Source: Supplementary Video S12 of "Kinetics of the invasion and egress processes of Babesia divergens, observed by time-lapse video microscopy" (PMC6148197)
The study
The authors film live Babesia divergens (Bd Rouen 1986 strain), a parasite that multiplies inside red blood cells, in asynchronous cultures of human A+ erythrocytes, to describe how it enters and leaves its host cell.

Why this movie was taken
It follows an erythrocyte, marked by a black arrow, that holds two paired pyriforms at the start (a paired pyriform is two attached pear-shaped sister parasites). Red is PKH26, a lipid dye labelling the erythrocyte plasma membrane; green is MitoTracker Green, labelling parasite mitochondria; both are overlaid on grey bright field. Single panel, confocal microscope, 63x oil objective, 37 °C, 5% CO2, cells in suspension. One frame every 1.303 s, 196 frames, with the clock in seconds printed on the frames (0 to 254.085 s). No scale bar is visible; human erythrocytes are about 8 µm across.

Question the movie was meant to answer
What happens over time to the parasites and to the erythrocyte marked by the arrow, including its shape and size?

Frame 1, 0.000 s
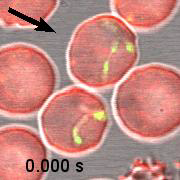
Inside the arrowed erythrocyte, *Babesia divergens* has already multiplied and the host is still intact. A mature human red cell has no mitochondria of its own, so MitoTracker signal marks living parasites, while PKH26 outlines the host's membrane. In other work, a merozoite invades, soon loses the vacuole around it, feeds in the host cytoplasm and divides into attached pear-shaped sisters. A second division can give two paired pyriforms, four parasites in all. Eventually they must break through the membrane and its spectrin skeleton to reach new cells. The movie asks whether and how these parasites leave, and what that does to the shape and volume of their host.

At the start, the arrowed cell shows about three mitochondrial foci, clustered in one half of the cell; a fourth could be out of focus or overlapping, so the frame alone does not resolve all four parasites. The membrane is continuous and the cell is about as wide as its uninfected neighbours, with no sign of lysis or shrinkage. Its outline is slightly angular, probably from contact with adjacent cells or from parasites pressing near the edge. The infected cell touching it also holds mitochondrial foci, joined by a faint PKH26-bearing strand that probably belongs to parasite bodies, and offers a useful comparison.

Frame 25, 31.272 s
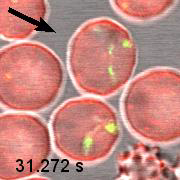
The parasites in the arrowed erythrocyte are shifting within a host that is still sealed; egress has not begun. Three MitoTracker foci stay in the same half of the cell and change position and brightness only modestly. One remains against the membrane, while the two inner ones line up and drift slightly apart. This could be parasites flexing or turning, but rotation of the floating cell or a small focus change would look similar. A faint MitoTracker patch persists near the membrane beside a greyish area, which strengthens the case for a fourth parasite lying out of focus.

The PKH26-labelled membrane stays continuous, and the erythrocyte becomes slightly oval without shrinking. Its angular side smooths after a neighbouring cell moves away, so contact probably explains part of that shape, although parasites pushing from inside cannot be excluded. In the adjoining infected cell, the strand-linked foci draw closer and one looks rounder, again without host rupture. Parasite movement alone therefore does not signal imminent exit.

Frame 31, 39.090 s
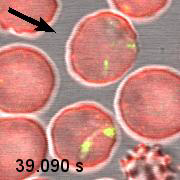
The parasites in the arrowed erythrocyte are still moving inside an unruptured host, now partly out of the imaged plane. The MitoTracker focus at the membrane almost disappears by about 36 s, then returns as a small, weaker signal at the edge, while the upper inner focus fades to a trace and the lower one persists. Mitochondria are unlikely to be lost and regained in seconds, so parasites tilting or sliding in depth, or rotation of the whole cell, explains this better than parasite death.

Beside the edge parasite, the host outline becomes less distinct and slightly uneven. The parasite may be pressing there, but a tilted membrane would look similar, and no parasite has emerged. The erythrocyte rounds a little as it drifts away from its infected neighbour, without clear shrinkage. In that neighbour, the strand still links both foci, in keeping with sister parasites that remain attached.

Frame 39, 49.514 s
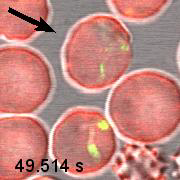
The parasites in the arrowed erythrocyte are still confined, and egress has not begun. The lower MitoTracker focus stays as a narrow streak and the edge focus stays close to the membrane. The faint inner focus near it brightens and fades repeatedly within seconds, which supports the earlier reading that mitochondria are passing through the thin optical section rather than losing activity. The host does not shrink measurably. Its membrane looks flatter, with a slight corner beside the greyish area that probably contains parasite bodies. They may be pushing on the membrane skeleton there, but cell tilt could give the same outline, and PKH26 shows no clear gap.

In the other infected erythrocyte, the linked parasites swing by roughly a third of a right angle while their foci stay about equally far apart. They therefore turn as a unit, consistent with attached sisters, although rolling of the host against the uninfected cell now touching it could contribute.

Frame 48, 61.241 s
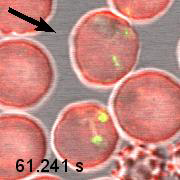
The arrowed erythrocyte turns as a whole with its parasites still sealed inside. Between about 57 and 61 s, the edge focus, the lower streak and the greyish area all swing the same way around the cell by roughly 15 to 25 degrees, so host rotation explains most of this shift better than independent parasite movement.

Just before, at about 53 to 55 s, the PKH26 label brightens in a small patch at the membrane beside the greyish area while the edge MitoTracker focus nearly vanishes. The patch then fades and the focus returns. Parasites may have briefly buckled the membrane there, but tilting membrane passing through the optical section would look the same. No break persists and the host does not shrink. Its new flattened side abuts the erythrocyte it has drifted against, so contact probably shapes it.

In the other infected cell, the strand persists and the foci sit only slightly closer, consistent with sisters that remain attached.

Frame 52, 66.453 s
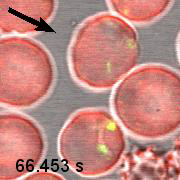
The arrowed erythrocyte rocks back as a sealed unit, and its parasites ride along; there is still no exit. The edge MitoTracker focus and the inner streak both swing about 25 degrees around the cell in the opposite direction to the turn at 57 to 61 s, which cancels it, and the streak's long axis turns with them. This matched reversal supports whole-cell rocking, perhaps driven by fluid flow or contact with neighbours, over separate parasite movement.

At about 64 s the edge parasite's signal brightens right against the membrane, where the outline looks slightly stepped. By 66 s both foci are dimmer, while those in the other infected cell stay bright, so the parasites have more probably tilted out of the optical section than lost mitochondrial activity. The parasite may be pressing on the membrane, but no lasting gap or shrinkage shows.

In the other infected erythrocyte, the linked foci turn slightly and keep their spacing, still behaving as attached sisters.

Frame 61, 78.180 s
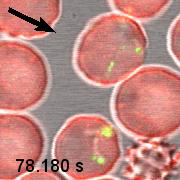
The arrowed erythrocyte is still rolling with its parasites sealed inside. The edge MitoTracker focus, the inner streak and the greyish area all move roughly 10 to 20 degrees around the cell together. The edge signal fades by about 75 s, then returns as a compact spot at 78 s, when the streak appears double and the faint inner focus reappears. Their return indicates that living parasites are again crossing the optical section; the double streak may be two mitochondrial regions or two parasites. The outline stays indistinct and slightly stepped beside the edge parasite as the cell turns, so the parasite may be distorting the membrane locally, although tilt remains possible. The host flattens against its neighbour without clear shrinkage.

In the other infected erythrocyte, the foci separate by about 15 to 20% and the lower one gains a small companion. The strand persists, so sisters flexing or tilting fits better than detachment. A crenated erythrocyte drifts alongside; its spiky membrane could reflect stress or earlier damage, but its history is unknown.

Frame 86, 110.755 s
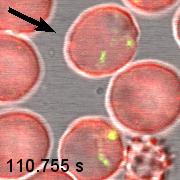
The arrowed erythrocyte stops rolling steadily and rocks instead, with its parasites still sealed inside. The edge MitoTracker focus and the inner streak swing back about 10 degrees by roughly 94 to 100 s, then return to nearly their earlier positions, so the parasites again move mostly with their host. The cell becomes slightly oval near 100 s and rounds again without shrinking.

As the host loosens from its neighbour, the flattened side rounds up, confirming that contact shaped it. The small corner beside the edge parasite persists and rocks with the cell. That strengthens the case for a real local deformation, with the parasite probably pressing on or anchored near the membrane skeleton, and weakens tilt as the sole explanation. PKH26 shows no clear gap and no parasite has emerged.

In the other infected erythrocyte, the strand still links the foci. The lower one alternates between a spot and a paired streak, consistent with mitochondria turning through the optical section.

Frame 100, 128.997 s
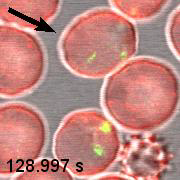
The arrowed erythrocyte resumes rolling in its earlier direction and carries its parasites along, still sealed inside. The edge MitoTracker focus, the inner streak and the greyish area all move about 20 to 25 degrees around the cell. The turn begins soon after 111 s and is roughly two-thirds complete by about 121 s, so the rocking was only a pause. The edge focus dims near 113 and 126 s and returns each time, as expected for living parasites crossing the optical section.

The step in the membrane beside the edge parasite is clearest at about 117 to 122 s, before that side meets the uninfected neighbour. Contact therefore cannot have made it, and local distortion by the parasite remains the likelier cause. The host then becomes oval where two neighbours touch it, probably from their pressure; it neither shrinks nor shows a PKH26 gap.

In the other infected erythrocyte, the strand stands out more around 117 to 122 s and the lower focus rounds up at unchanged spacing, consistent with attached sisters tilting.

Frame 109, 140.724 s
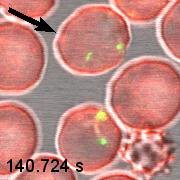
The arrowed erythrocyte turns back slightly and still holds its parasites; egress has not begun. The edge MitoTracker focus and the inner streak shift together by roughly 10 to 15 degrees against the preceding roll, so the host again carries them as it turns. Both dim at about 138 s and recover within 3 s, while the greyish parasite area becomes less distinct, as expected if the parasites tilt through the optical section.

The uninfected neighbour pulls away by about 135 s and the host becomes slightly rounder, but the step beside the edge parasite remains with free space outside it. This further supports a local distortion made by the parasite, perhaps by pressing on or disturbing the membrane skeleton. PKH26 is faint along that side without a definite gap, and the cell has not shrunk.

In the other infected erythrocyte, the linked foci turn about 20 degrees and the strand becomes a clear curve between them, supporting sisters that are still attached. The crenated cell now presses its spicules against the uninfected erythrocyte, with no evident effect on that cell's integrity.

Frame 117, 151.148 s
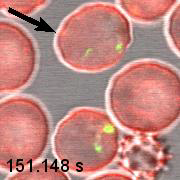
The arrowed erythrocyte keeps rolling slowly with its parasites sealed inside, while its membrane deformation becomes sharper. The edge MitoTracker focus and the inner streak turn together by only about 10 degrees, so the host is still carrying them. The edge focus shrinks and dims at about 145 to 147 s and recovers by 150 s, again fitting parasites that tilt through the optical section.

Beside that parasite, the step becomes a distinct corner with a small notch by about 150 s, although no neighbour touches the membrane there. The parasite is probably pulling on, pressing on or locally weakening the membrane skeleton. PKH26 is faint at the notch, but the thin optical section cannot distinguish a small opening from a fold. No parasite has emerged and the host has not shrunk.

In the other infected erythrocyte, the linked foci swing about 30 degrees, with the strand intact and the spacing slightly shorter. This fits attached sisters turning, probably with their rolling host.

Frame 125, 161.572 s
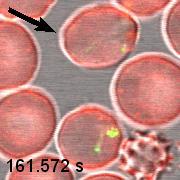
The parasites in the arrowed erythrocyte remain sealed in and tilt largely out of the optical section as the host turns about 10 degrees further. Both MitoTracker foci fade; the edge one brightens briefly at about 156 s, nearly vanishes by 160 s and partly returns, so depth changes again fit better than lost mitochondrial activity.

The small notch beside the edge parasite softens without anything escaping, which argues against an open breach there. From about 158 s, PKH26 instead builds up in a patch where the greyish parasite area meets the membrane. The parasites may be folding or pressing the membrane, but tilted membrane could also look like this. The host becomes more oval while touching its neighbour; since its long axis lengthens slightly as its short axis narrows, this is reshaping rather than clear shrinkage.

In the other infected erythrocyte, the still-linked foci turn about 15 degrees at unchanged spacing, consistent with attached sisters. The crenated cell has separated from the uninfected erythrocyte, which stays intact.

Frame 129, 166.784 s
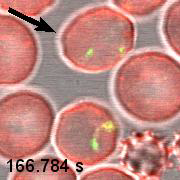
The parasites in the arrowed erythrocyte stay alive and confined; they tilt back into the optical section while their host barely turns. Both MitoTracker foci are faintest at about 164 s and recover together within 1 to 3 s, the inner one changing from a thin streak to a compact, bright spot. This shared recovery confirms that the earlier fading was not lost mitochondrial activity and suggests the whole cell rocked in depth.

The PKH26 patch beside the greyish parasite area persists but narrows by 166 s, so a fold or tilted membrane remains possible. The uninfected neighbour now presses near the edge parasite and flattens the host there, making local contours hard to attribute to the parasite. The host has not measurably shrunk, and nothing has emerged.

In the other infected erythrocyte, the upper focus dims as the lower one brightens and elongates, at unchanged spacing. With the strand still visible, this fits attached sisters tipping together.

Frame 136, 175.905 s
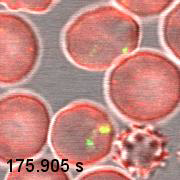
The parasites in the arrowed erythrocyte remain confined as their host is squeezed between neighbours. The inner MitoTracker focus thins to a streak, fades by about 173 s, returns briefly and fades again, while the edge focus dims at about 169 s and then recovers. Unlike the shared fading before, the two now differ. The host may be tilting so that only the inner parasite leaves the optical section, or the parasites may be moving independently; these frames cannot separate the two.

The uninfected neighbour presses closer and slightly indents the host beside the edge parasite, so that contour cannot be credited to the parasite. The PKH26 patch near the greyish parasite area fades without anything escaping, which favours a transient fold or tilted membrane over a rupture. The host stays oval without clear shrinkage.

In the other infected erythrocyte, the foci turn about 10 degrees and sit slightly closer as the strand fades, consistent with attached sisters tilting. The crenated cell's spicules reach the uninfected erythrocyte again, which stays intact.

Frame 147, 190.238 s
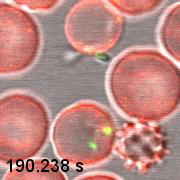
The arrowed erythrocyte rounds up and gives way before any *Babesia* parasite is outside; egress follows. From about 177 s the PKH26 signal over its centre fades, and by 178.5 s both MitoTracker foci have left the optical section. At 182 to 184 s the membrane folds inward on a side free of neighbours, probably pulled or pushed by a moving parasite. By then the projected area has fallen about 15% while the bright refractive rim is unchanged. The host therefore probably still holds its haemoglobin and is rounding from a disc, which lifts its upper and lower membrane out of the section.

The rim dims sharply between 185.0 and 186.3 s, probably as the host becomes permeable and haemoglobin escapes. One body protrudes at 187.6 s, with a bright focus still just inside, and two lie outside by 190 s, one clearly MitoTracker-positive. In induced *B. divergens* egress too, deformation, rounding and permeabilisation precede escape by seconds, and blocking actin stops the escape but not the permeabilisation [PMC12872469].

The exit lies near the fold and far from the earlier corner beside the edge parasite. The projected area ends about a third smaller, yet PKH26 still outlines a nearly continuous membrane. Pale internal streaks may be remaining parasites. The other infected erythrocyte keeps its size, rim and linked foci.

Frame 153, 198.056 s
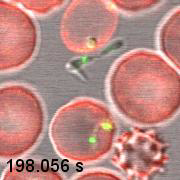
The *Babesia* parasites continue to escape: a third joins the two outside within about 1.3 s, and at least one stays behind. By 191.5 s the three fan out from one stretch of host membrane, suggesting a shared exit site. They then flex and swing rapidly, and by 198 s a V-shaped group joins a longer body through a thin bridge, so some sisters probably remain attached. Without flagella, they probably move by the actin-myosin gliding machinery known in related parasites. Their MitoTracker signal persists, while they carry little visible PKH26, arguing against wrapping in host membrane.

The parasite inside appears at 195.5 s and travels roughly 3 to 4 µm to the exit side in 2.6 s. It makes the suspected fourth parasite credible and suggests active movement, though flow may help. The host remains small, turns oval and keeps a pale interior with a PKH26 outline, consistent with a haemoglobin-depleted ghost. The other infected erythrocyte remains intact.

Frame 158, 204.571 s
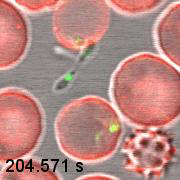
The freed *Babesia* parasites keep flexing but do not separate, and the last visible parasite has not yet left the ghost. From about 200 s the V-shaped group opens and its pale arm swings round toward the ghost. By 204.6 s two pear-shaped bodies lie almost end to end, joined by a thin bridge at their narrow ends. This strengthens the case for a paired pyriform still attached after egress. The pale third body meets them near that bridge, by attachment or mere overlap. Their changing angles suggest active bending, probably motor-driven, although the ghost's drift may also move them.

One sister's far end now rests against the ghost membrane, with no sign of re-entry. The parasite inside stays at the exit-side membrane until about 203 s, then fades to a speckled MitoTracker signal, more likely by tilting out of the optical section than by exiting. The ghost stays pale and PKH26-outlined without further clear shrinkage, so its collapse stopped once the first parasites were out. The other infected erythrocyte remains intact.

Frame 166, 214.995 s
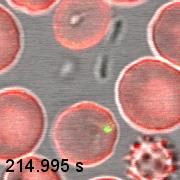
Two of the freed *Babesia* parasites behave as a pair that is still joined, the third drifts off alone, and the last one roams inside the ghost. At 205.9 s a bridge links the two sisters, with one drawn thin. From 207 s they look like rod-like bodies with a gap of about 2 µm, across which the connection is faint at 207 to 208 s and then hard to see. Yet they stay end to end with their centres about 4 µm apart as they drift. Two free motile merozoites would hardly hold that spacing, so a thin, stretched tether of a late-dividing pair probably persists. The third body is apart by 208.5 s, then tumbles and blurs as it leaves focus. MitoTracker fades in the outside parasites, but one sister flashes bright again at 212.4 s, so depth changes explain the fading better than lost mitochondrial potential or bleaching.

A refractile body, probably the fourth parasite, moves from the exit side to the far side of the ghost, nearly 4 µm in 2.6 s, then wanders more slowly near the centre. Haemoglobin loss probably leaves a less viscous interior for it to move through, by motility or passive drift. The ghost keeps its reduced size and PKH26 outline; the other infected erythrocyte remains intact.

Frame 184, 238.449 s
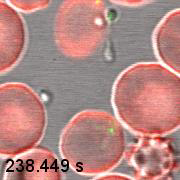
The freed *Babesia* parasites now explore red cell surfaces, but none has visibly invaded. The lone third parasite touches the uninfected erythrocyte beside it by about 223 s, overlaps it until about 233 s with a tail trailing outward, is back at the rim at 234.5 s and sits outside by 238 s. It probably slid over the surface: that host shows no lasting deformation, and a brief attachment that fails to progress is plausible.

The two sisters swing back toward the ghost and remain a joined pair. A thin strand connects their narrow ends at 220 and 224 s and again at 237 to 238 s, when it runs from the pear-shaped sister to the rounded, MitoTracker-positive one. Their centres stay about 4 µm apart in most frames although the bodies turn, so a thin, flexible tether holds them. Their MitoTracker signal is strong again by 219 s, which argues against permanent loss of mitochondrial potential or bleaching.

The parasite left inside keeps roaming and ends just inside the membrane nearest the sisters, without exiting. The ghost looks more oval and softer-edged, perhaps from tilt or defocus, while the other infected erythrocyte stays intact.

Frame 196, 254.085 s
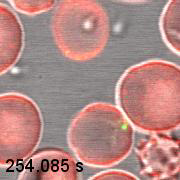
The *Babesia* sisters finally separate, and one may be starting an invasion as the movie ends. At 239.8 s they still lie end to end; by 241 s no strand joins them, and they point in different directions and drift from about 4 to 5.5 µm apart by 244 s. The tether has therefore probably broken between these frames, about 48 s after the parasites were out. The MitoTracker-positive sister leaves the ghost, and a dark body, probably this parasite, nears the erythrocyte on the far side by about 249 s and touches it with its tapered tail trailing at 250 s. At 251.5 s that cell's membrane is sharply dented and folded; by 253 s its outline is smooth, with a pale streak within. Merozoite entry could cause this. In other *B. divergens* work, however, contact to full entry takes about 11 s [PMC12872469], so a parasite on top or a residual fold cannot be excluded.

The other sister stays outside the ghost. The third parasite briefly kinks its neighbour's rim at 241 s, detaches by 244 s and reaches another erythrocyte by 254 s, so its contacts with the first one failed. The fourth leaves view, returns and ends inside the pale, still smaller ghost, which looks rounder with a clearer PKH26 ring; its earlier softness was probably tilt or defocus. The other infected erythrocyte remains intact.

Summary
*Babesia divergens* multiplies inside a red cell, then must breach the host's membrane and spectrin skeleton to reach new cells. From 0 to about 177 s, the arrowed erythrocyte rolls and rocks as a sealed cell. Its parasites mostly ride along, and their MitoTracker foci fade and return as they cross the optical section. A notch forms beside the edge parasite by about 150 s, then softens without anything escaping.

From about 177 s the host rounds up, and at 182 to 184 s its membrane folds inward. Its refractive rim dims between 185.0 and 186.3 s, probably as it becomes permeable and loses haemoglobin. Only then do parasites appear outside: one at 187.6 s, two by 190 s and three by 191.5 s. The freed parasites bend and swing, probably by actin-myosin motility. Two sisters stay joined by a thin tether until about 240 s. The third contacts an erythrocyte and detaches by 244 s; one sister may be entering a different one at 251.5 to 254 s. A probable fourth stays in the ghost. The other infected erythrocyte never ruptures.

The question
The movie answers this mostly, but not completely. Three parasites leave the arrowed erythrocyte, two of them as an attached pair that separates outside about 48 s later. The host changes from a full-sized, slightly angular or oval cell, through a brief inward fold, to a small, round, pale ghost. Its projected area is about 15% down at 184 to 185 s, while the rim is still bright, and about a third down by 189 s. It then varies between round and oval but does not recover its size. The early loss is best explained by disc-to-sphere rounding with haemoglobin still inside, but projected area alone cannot separate rounding, volume loss and membrane loss. All four parasites were never resolved together before egress, the breach itself was not seen, and invasion remains unproven at 254.085 s.

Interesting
1. A parasite probably remains in the ghost (195.5 to 254 s), crossing about 4 µm in 2.6 s. The exit may reseal or be hard to find. I am moderately confident, since the body shows only weak MitoTracker signal late on and could lie above the ghost. Fast three-dimensional imaging with a parasite-specific label, with and without an actin inhibitor, would test its position and motility.

2. The host rounds up first, loses its rim next and releases parasites last, all within about 10 s, while PKH26 still outlines it almost continuously. Permeabilisation may therefore precede escape through a small or short-lived hole, as in induced egress, where blocking actin stops escape but not permeabilisation [PMC12872469]. I am fairly confident of the order, less so of resealing. Haemoglobin absorbance imaging, plus fluorescent dextrans of different sizes added before or after egress, would measure leakage and closure.

3. The parasites leave near the inward fold, roughly a quarter turn around the cell from the corner beside the edge parasite. The long-lasting corner therefore probably did not mark the exit, whereas the brief fold may have. My confidence is moderate, because the host could have turned while the foci were out of view, although a PKH26 patch on its rim kept its place. Imaging labelled spectrin through egress, with and without protease inhibitors, would show whether local weakening predicts the exit site.

